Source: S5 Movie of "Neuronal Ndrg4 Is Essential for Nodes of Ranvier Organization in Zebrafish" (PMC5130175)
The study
The authors disrupt ndrg4 in zebrafish embryos, by CRISPR mutation or by a splice-blocking morpholino (knockdown embryos are called morphants), and examine the axons and Schwann cells of the posterior lateral line nerve (PLLn).

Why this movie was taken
It is part of a test of transport along PLLn axons. It shows one living, anaesthetised ndrg4 morphant at 48 hours post fertilization, embedded in agarose. mito::GFP mRNA was injected at the one-cell stage, so green marks mitochondria; no other marker is described. Single panel, confocal, lateral view, anterior to the left and dorsal to the top. One image every 4 s for about 6 min (89 frames). No clock or scale bar is visible in the frames supplied, and no scale is given. A separate movie (S4) shows a control embryo filmed the same way.

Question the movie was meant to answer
How do mitochondria behave along the nerve in an ndrg4 morphant: do they move, in which direction and how fast, and how does this compare with a control?

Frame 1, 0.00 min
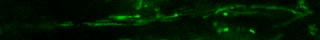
The posterior lateral line nerve carries sensory axons from a ganglion behind the ear toward the tail, where they innervate the hair cells of the neuromasts, and Schwann cells run alongside them. In such axons generally, mitochondria ride microtubules whose plus ends point away from the cell body: kinesin carries them tailward (anterograde), dynein brings them back toward the ganglion (retrograde), and many stay docked where they supply ATP and buffer calcium. The movie asks whether this traffic persists when ndrg4 is knocked down; fewer moving mitochondria, or slower or one-sided movement, would point to different faults in motors, tracks or docking.

At the start, mito::GFP shows mitochondria strung out along the body axis in thin, roughly parallel streaks, as expected inside axons, so this stretch of the morphant nerve does contain mitochondria. They are unevenly spread: dense runs are separated by sparse stretches, including a gap in the close-up holding only one faint spot, where a passing mitochondrion would be easiest to see. The gap could also reflect axons leaving the focal plane. Because the mRNA was injected at the one-cell stage, Schwann, skin or muscle cells may be labelled too; the bright clumps and curved strands toward the tail are probably partly theirs. A single frame cannot tell moving mitochondria from docked ones.

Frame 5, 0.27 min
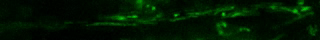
Mitochondria are moving in the morphant axons, so the knockdown has not abolished transport. The clearest movement is tailward: a streak midway along the nerve extends its leading end frame by frame into the sparse stretch, which is well filled by 0.27 min, and a short streak nearer the head probably runs tailward and closes up on the longer one ahead of it. This is the direction expected of kinesin-driven, anterograde transport. The sparse stretch therefore contained in-focus axons with few mitochondria, rather than axons lost from the focal plane.

Bright spots beside the moving streaks hold their places, which argues against whole-embryo drift and suggests docked mitochondria, though some may lie in other cells. The clumps ventral to the nerve bend and reshape without travelling along it, consistent with mitochondria in a non-neuronal cell. At the tailward fork, signal gathers into two bright patches, possibly arriving mitochondria. Retrograde movement remains uncertain, because similar streaks can be confused between frames 4 s apart, and normal speed cannot be judged without the control.

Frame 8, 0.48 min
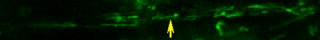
Tailward transport continues in the morphant, and several axons carry it at once. One ventral streak can be followed in successive frames: both its head-side and tail-side ends shift tailward, so the mitochondrion, or a train of them, is travelling rather than merely elongating. Another advances as far as a stationary spot at the head-side edge of the formerly sparse stretch, where the authors' arrow now points. Nearer the tail, a bright dorsal streak probably covers more ground in the same time, so speeds may differ between axons, as expected if motors pause and restart independently.

The short streak and round spot just dorsal to the first mover stay in place, though signal bridges them at 0.34 min and is gone again by 0.41 min. They look like docked mitochondria beside active tracks, with something small probably passing between them. The bright patches at the fork have dispersed, so the earlier suggestion of arriving mitochondria gathering there is not supported. Headward movement remains uncertain: signal newly appearing on the head side of one stationary spot could have come from either direction.

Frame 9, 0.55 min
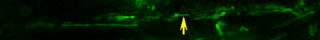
The tracked mitochondrion has run past the stationary spot and on toward the tail, so its track stays usable beyond a probable docked mitochondrion. In 4 s the streak on the spot's head side gives way to one on its tail side, its leading end advancing by about the streak's own visible length while the spot holds its place. The authors' arrow follows it. This fits a sustained kinesin-driven run.

In the ventral axon, the gap between two streaks has closed while the tailward end stays put. The rear mitochondria probably moved up behind a leader that has paused, although headward extension of the front streak could look the same.

Just dorsal, signal again bridges the spot and the short streak I called docked, as it did at the start and at 0.34 min. Such on-and-off bridging is better explained by a small mitochondrion sliding or passing between two that stay than by the docked ones leaving. The tailward end has drawn back slightly, so headward movement remains possible. Signal near the fork also rearranged, but too much for one interval to give a direction.

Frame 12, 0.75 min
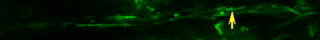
The tracked mitochondrion, or tight train of them, keeps running tailward without a visible stop. Over 12 s it covers more than three times its own visible length, and its steps do not shorten. That is sustained anterograde transport, probably kinesin-driven, so in this morphant axon neither motor nor track fails over this stretch. Near the fork it overlaps other mitochondria, so its identity there rests partly on the authors' arrow.

The spot it passed holds its place, as does another at the fork, which supports docking. In the ventral axon the head-side end of the streak shifts tailward while its tailward end fades, so the mitochondria I suggested had paused are probably moving on. Faint signal fills the axon just ventral to the passed spot, probably more tailward traffic.

The bright dorsal streak keeps both its place and its tailward end, so its slight earlier retreat was not the start of a headward run. I still cannot follow a clear retrograde mover.

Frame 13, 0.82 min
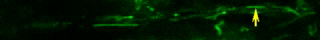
The tracked mitochondrion, or train, leaves the crowded fork and runs on tailward in a dorsal axon, and it is speeding up. In this 4 s it advances by more than its own length, its largest step so far and nearly twice the steps it made on either side of the docked spot. The motors, probably kinesin, have therefore neither stalled nor slowed in the crossing; fewer obstacles or better motor engagement beyond the fork could both explain the faster run. It now stands out as a bright, separate streak where this axon was faint before, which supports the authors' tracking through the overlap. A dimmer streak just ventral to it may also have shifted tailward, but by much less.

In the ventral axon, the head-side end moves tailward a long way and the tail-side end only a little. The mitochondria there are therefore travelling as a group that is closing up, with the rear ones probably faster than the leaders; this strengthens the earlier reading that they are moving on. Signal has also brightened on the head side of the spot at the fork, possibly new arrivals.

The dorsal streak's tailward end draws back slightly again, too little to call retrograde transport, while the passed spot stays docked.

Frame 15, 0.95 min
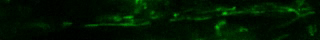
The tracked mitochondrion, or train, has left its earlier position in the dorsal axon within 4 s. It probably joined the brighter streaks at the tail end, but it can no longer be told apart from them and the authors' arrow is gone, so the run ends here for us, not necessarily for the mitochondrion.

Tailward traffic continues behind it. The mitochondria brightening on the head side of the fork spot first form a streak reaching up to it; then that streak thins as the axon beyond fills. They have probably passed the spot, which stays put, as the first mover passed the other docked spot.

The ventral axon's streak first shifts slightly headward, then lengthens at both ends, so my reading of a group closing up does not hold. Its tailward extension fits anterograde movement. The headward extension could be the first dynein-driven retrograde mover, but a newcomer from the head side, where a faint streak had appeared, would look the same.

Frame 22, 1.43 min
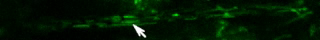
Anterograde traffic still dominates, and the axons keep being resupplied from the head side. The long ventral train empties from its head end while mitochondria fill the axon beyond, running under the docked spot and toward the fork by 1.23 min. This weakens the retrograde option I left open for it: the headward extension gave way to tailward clearing, and was probably a newcomer joining from behind. Behind it, a faint streak enters nearer the head and probably advances in steps of about its own length, though look-alike streaks limit that tracking.

The train breaks into separate streaks with changing gaps, as expected if each mitochondrion's motors, probably kinesin, run and pause independently. The bright dorsal streak and the docked spot hold their places as traffic passes, so docking persists beside working tracks.

The authors' arrow now marks a streak newly appeared between the dorsal streak and the ventral axon. Its direction cannot be read from one frame, and I still see no convincing retrograde run.

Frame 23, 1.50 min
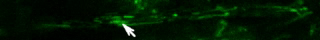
The morphant axon now shows its first good candidate for retrograde transport. The marked mitochondrion, or tight group, lies between the bright dorsal streak and the ventral axon. In 4 s it leaves that stretch nearly empty, while signal brightens just to the head side, where the authors' arrow has moved. A headward step of roughly its own length fits dynein-driven return toward the ganglion, so knockdown probably leaves both directions working. One interval, in a crowded stretch, still allows confusion with a neighbour.

The dorsal streak keeps its head-side end and the docked spot stays put, so the whole nerve has not shifted headward. Just ventral to the vacated stretch, mitochondria fill the axon further toward the tail, probably continuing anterograde traffic alongside the headward mover.

Nearest the head, one streak disappears and another appears farther headward. This could be a second retrograde mover, or a newcomer following one that moved tailward.

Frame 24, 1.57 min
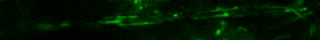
The headward candidate still fits retrograde transport, but its run cannot be followed to an end. The stretch where the arrow pointed has emptied between the dorsal streak and the ventral axon, and the brightest mitochondria now form a streak just to its head side. That is a second small headward shift, probably dynein-driven. The authors' arrow is gone, though, and the vacated mitochondria could partly have joined a neighbouring axon.

The dorsal streak, which I described as holding its place, is no longer static. Its tailward end advances by roughly a third of its earlier length, and a second segment, separated by a slight gap, now lies behind it. A paused mitochondrion has probably resumed anterograde movement with another following, so at least part of that streak was paused rather than permanently docked. The spot farther tailward has not moved, which argues against drift.

Nearest the head, the long streak has separated into two, showing that it held more than one mitochondrion; the direction is unclear.

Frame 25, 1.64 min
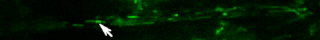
The retrograde candidate is probably still running toward the ganglion, so the loss of the arrow last time did not mark the end of its run. In 4 s the bright streak between the dorsal and ventral axons largely clears from its head-side stretch, and a compact bright streak now lies farther headward, where the authors' arrow reappears. This third headward shift is the largest so far, about the length of the new streak, and fits dynein-driven transport in the morphant. A newcomer from the head side remains possible, but would have had to cover a longer distance in one interval.

Just ventral and headward of it, a short streak has probably stepped tailward, suggesting opposite traffic side by side in the nerve, though look-alikes limit this.

The dorsal streak loses its head-side part while its tailward end holds, consistent with rear mitochondria closing up on a leader that has paused again. The docked spot stays put, arguing against drift.

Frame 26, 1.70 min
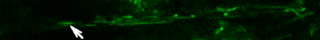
The marked mitochondrion, or tight group, makes its clearest headward run yet, strengthening the case that retrograde transport survives in this morphant. In 4 s its former site almost empties, leaving only dim signal, and a bright streak appears toward the ganglion, where the authors' arrow follows. The step exceeds the streak's own length, faster than its earlier shifts, as if dynein-driven movement has become more continuous outside the crowded stretch.

The short ventral streak steps tailward by about its own length, so the two have probably passed each other on neighbouring tracks, though a swap of identities between them cannot be fully excluded.

The ventral axon fills farther tailward, and a compact spot appears beyond the docked one, probably more anterograde traffic. Both ends of the bright dorsal streak shift headward while docked spots hold still, so its mitochondria may be reversing; my reading of a paused anterograde leader is now less secure.

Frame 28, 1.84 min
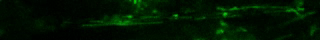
The retrograde mitochondrion, or tight group, probably takes one more step of about its own length toward the ganglion, then fades. At 1.77 min its site has nearly emptied and a dimmer streak lies headward; by 1.84 min only a faint trace remains and the authors' arrow is gone. The fading probably means the nerve leaves the focal plane here, so this is not evidence of a stall, and the rest of its dynein-driven run cannot be judged.

Anterograde movement continues in the same morphant. Beyond the fork spot, a bright dorsal segment advances tailward in two successive intervals, and the compact spot beyond the docked one steps tailward before its identity is lost among similar streaks. Both docked spots stay put.

The short ventral streak has probably joined the ventral train, whose head end first brightens. That train then extends well headward, which could be newcomers from the dim region ahead or retrograde movement. The dorsal streak stays near its place, so the reversal I suggested is not supported.

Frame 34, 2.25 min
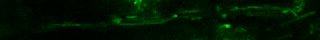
Transport runs both ways in the morphant. The headward extension of the ventral train, left unexplained last time, is probably retrograde: a group of mitochondria separates from it and shifts toward the ganglion over several intervals, opening a gap behind. Its shifts are uneven, the first being large, as if dynein-driven movement pauses and restarts. The group then grows dim and blurred, probably leaving focus. A streak next appears there and steps tailward, more likely a newcomer than a reversal.

Anterograde runs are clearest farther tailward. A compact mitochondrion beyond the fork covers similar distances in successive intervals, several times its own length each, before merging with brighter signal: a steady run, probably kinesin-driven. Later, a streak passes ventral to the docked spot and advances by more than its own length in 4 s.

The bright dorsal streak lengthens tailward once, then shortens and stays put, probably a docked mitochondrion briefly joined by a passing one.

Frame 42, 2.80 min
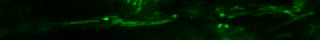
The morphant now shows its most traceable retrograde run, and it corrects an earlier note: the bright dorsal streak I called probably docked was only paused. Its mitochondrion, or tight group, condenses into a compact body, leaves its place and moves toward the ganglion in every sampled frame until 2.59 min. Its fastest step comes between 2.45 and 2.52 min; it then slows and barely moves through 2.80 min. Probably dynein engaged, pulled it along and then lost out to docking or opposing kinesin. The rounding may mean the mitochondrion shortened or turned end-on. The two docked spots farther tailward hold still, which rules out drift.

Anterograde supply continues ventrally. A streak entering nearer the head advances by about its own length in each of two successive 4 s intervals before reaching the train, roughly twice the retrograde body's best step. Others follow it, and more mitochondria reach the fork spot, probably from the head side. Both directions therefore work here, though whether at normal speed needs the control.

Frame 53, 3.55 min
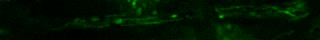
The paused retrograde mitochondrion, or tight group, in this morphant resumes its return toward the ganglion, but only in short bursts. It holds still until 2.93 min, shifts headward by about its own length by 3.07 min, hovers with a slight tailward slip until 3.27 min, then shifts headward again by 3.41 min and stops. Such stop-and-go movement could reflect dynein being switched on and off, opposed by kinesin, or held by docking. The body also dims and blurs, probably through defocus. The docked spot that earlier traffic ran past stays put, so drift does not explain the shifts. The fork spot, by contrast, rocks headward and back by about its own length twice, between 2.80 and 3.14 min and again around 3.3 min, as if tethered loosely rather than fixed.

Supply from the head side continues: by 2.93 min the entering streak has left its place while signal gathers at the train's head end, and a streak appears beyond the docked spot, probably mitochondria that passed it. As the retrograde body moves away and traffic thins, the compact body at the train's head end stands out. A body has been visible close to that place since the start of the movie, as the round spot beside the bright dorsal streak, so this is probably a long-term resident and not a new arrival. Thin streaks still extend alongside and beyond it, so it does not block the nerve.

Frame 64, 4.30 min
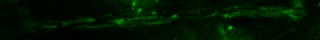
Anterograde supply continues in this morphant, past mitochondria that remain parked. The ventral train extends under the docked spot by 3.82 min. By 3.95 min a separate streak lies in the sparse stretch beyond while the train's tailward end has drawn back, and by 4.02 min signal reaches the fork spot. Mitochondria have probably broken away from the front of the train and run on with kinesin. The axon beyond the fork spot then brightens, consistent with some passing it, though the streaks merge there.

The compact body at the train's head end changes shape and dims before brightening again, but holds its place throughout, as expected of a docked resident. Streaks on either side keep changing, so it is not blocking the nerve. The retrograde mitochondrion, or group, makes one more small move: it holds until 3.82 min, shifts headward by about half its own length by 3.89 min and then stays there, faint and blurred, to 4.30 min. It does not return tailward in this interval, so dynein-driven progress has probably paused again rather than been undone; nearby streaks confuse its outline. At 4.30 min another streak appears nearer the head, either an arrival from the ganglion side or a retrograde mover.

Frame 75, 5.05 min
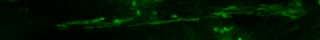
Anterograde supply stays strong in this morphant. The streak left undecided at 4.30 min was probably an arrival from the ganglion side: by 4.43 min its site is empty and a similar streak lies more than its own length tailward. Another enters behind it. Farther along, the gap between the docked spot and the fork empties at 4.43 min, then refills from the ventral train until thin mitochondria bridge it by 4.77 to 4.91 min.

At the fork, a bright group appears just headward of the resident spot by 4.57 min, holds through 4.91 min and is dispersed or out of focus by 5.05 min. This looks like a transient pause of arrivals; the axon beyond also fills.

The former retrograde body reverses: between 4.30 and 4.70 min it moves tailward by about one and a half times its own length, falls back headward by about one length by 4.84 min, then edges tailward again. A streak passing along the same line at 4.36 min leaves its identity only probable. The net tailward gain suggests that kinesin took over for a while. Complexes of the mitochondrial adaptor TRAK rebuilt outside cells avoid a kinesin-dynein tug-of-war [PMC10011603], so alternating motor control is at least as likely as balanced pulling. Ventral to the nerve, a spot and rod elongate, meet and later look fragmented, probably mitochondrial remodelling in a non-neuronal cell.

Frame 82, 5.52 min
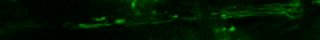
Traffic in this morphant first runs headward, then tailward delivery returns as a fresh group of mitochondria. Near the head, an isolated short streak holds place until 5.18 min, then moves toward the ganglion by more than its own length in each of the next two 4 s intervals, fading by 5.32 min: a probable dynein-driven run. The ventral train behaves similarly. Its leaders probably run on first; between 5.11 and 5.25 min its tailward end then draws back steadily while its signal builds on the head side. Headward movement is likely, though newcomers joining behind could mimic it.

A streak enters from the ganglion side by 5.32 min, and over the next two 4 s intervals the leading end of the signal moves tailward by more than that streak's length each time. By 5.52 min the front has nearly stopped while the head side clears, so the rear mitochondria have probably closed up on a paused leader, though some may have left focus. This fits kinesin-driven runs broken by pauses.

Two compact bodies just dorsal stay nearly still while this group runs up beneath them, so stopped mitochondria do not block neighbouring tracks. The ventral train reaches past the docked spot at 5.45 min and breaks up again. Axons beyond the fork fill too.

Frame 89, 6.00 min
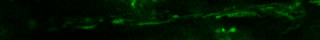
The paused leaders of the last wave have probably resumed, giving a sustained anterograde run through this morphant axon. Mitochondria pass beneath the compact body at the train's head end by 5.59 min, emerge as a bright streak by 5.66 min and reach the docked spot by 5.73 min. By 5.86 min a streak lies beyond that spot, and the axon past the fork has brightened by 6.00 min. The leading end covers similar distances per 4 s, as expected of steady kinesin-driven movement, though identity is less certain past the docked spot. Another streak meanwhile enters from the ganglion side and joins the mitochondria left behind.

The fork spot slips headward by about its own length between 5.59 and 5.73 min while the other docked spot holds. It rocked by a similar amount around 2.9 and 3.3 min and came back each time, so it is probably held by a loose tether; whether this slip is a release cannot be told before the movie ends. The former retrograde body wavers, then dims into two blurred spots; defocus or separation of a group is possible, and fission cannot be claimed.

The movie thus supports bidirectional transport in this morphant, with tailward runs followed more often than headward ones; reduced speed or frequency can be judged only against the control.

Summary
Sensory axons of the posterior lateral line nerve depend on mitochondria delivered from a ganglion near the ear. In axons generally, kinesin carries them tailward, dynein returns them, and docking holds some in place. In this ndrg4 morphant, mito::GFP shows all three behaviours, although the motors themselves are not seen. One mitochondrion, or tight group, ran tailward past a stationary one from about 0.5 min and sped up, reaching the dorsal axon beyond the fork by 0.82 min. A probable retrograde group moved toward the ganglion from 1.43 to 1.77 min. Another left its parking place after 2.25 min, slowed by 2.80 min, moved on in bursts until 3.89 min, then reversed tailward between 4.30 and 4.70 min. A third probable headward run, short and isolated, came at 5.18 to 5.32 min. Tailward supply recurred throughout, with a fresh group from 5.32 min passing the docked spot by 5.86 min. That spot kept nearly the same place, and tissue farther tailward crept headward only slowly, so drift does not explain the runs. Trains repeatedly formed, broke up and re-formed, probably because mitochondria paused and restarted independently.

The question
Mitochondria move in both directions in this morphant's nerve. Tailward transport is clear (0.48–0.82 and 5.32–5.86 min). Headward transport is well supported, best at 2.25–2.59 min, with 1.64–1.70 and 5.18–5.32 min as less certain examples. Most traffic I could follow went tailward, but crowded, look-alike streaks prevent a reliable count. The best tailward steps exceeded one streak length per 4 s, about twice the best step of the second retrograde group. The control (S4) also shows both directions beside stationary mitochondria. Its authors' marked tailward mover covered about 6% of the field per 4 s, against about 5% here, and the marked headward ones about 4–5% against 5%. If the magnification is the same, the morphant's selected runs are not obviously slower. No scale is given, and one selected run per direction in one embryo each cannot show whether speed or frequency is normal; a complete block is ruled out.

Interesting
1. Traffic passes stationary mitochondria (0.55, 5.86 min), yet they are not all held equally: one spot scarcely moves, while the fork spot rocks by its own length and back (2.8–3.4 min) and slips again at 5.59–5.73 min. Anchoring may range from rigid to loosely tethered. Passing is fairly certain; whether the mover and the parked mitochondrion share an axon is not. Label single axons and perturb a docking protein such as syntaphilin, which can stall both kinesin- and dynein-driven transport in vitro [PMC10011603].

2. A bright streak condensed into a compact body as it began moving headward (2.25–2.32 min), and that body later reversed (4.30–4.70 min). Shortening might accompany a change in motor engagement, but rotation end-on or regrouping would look the same. Confidence is low to moderate. Fast volumetric imaging of photoconverted mitochondria, with and without dynein inhibition, would test this.

3. Supply is intermittent: signal in the axons nearest the head rises and falls within seconds, with its strongest late peak at 5.39 min as the fresh group entered. I find no regular rhythm; the fluctuations lose their similarity within about 8 s, so chance bunching by pauses is the simplest explanation, and headward runs and defocus also empty this stretch. Pulsed release from the ganglion is not excluded. Longer recordings at the ganglion exit, with calcium imaging and a control, could separate these.

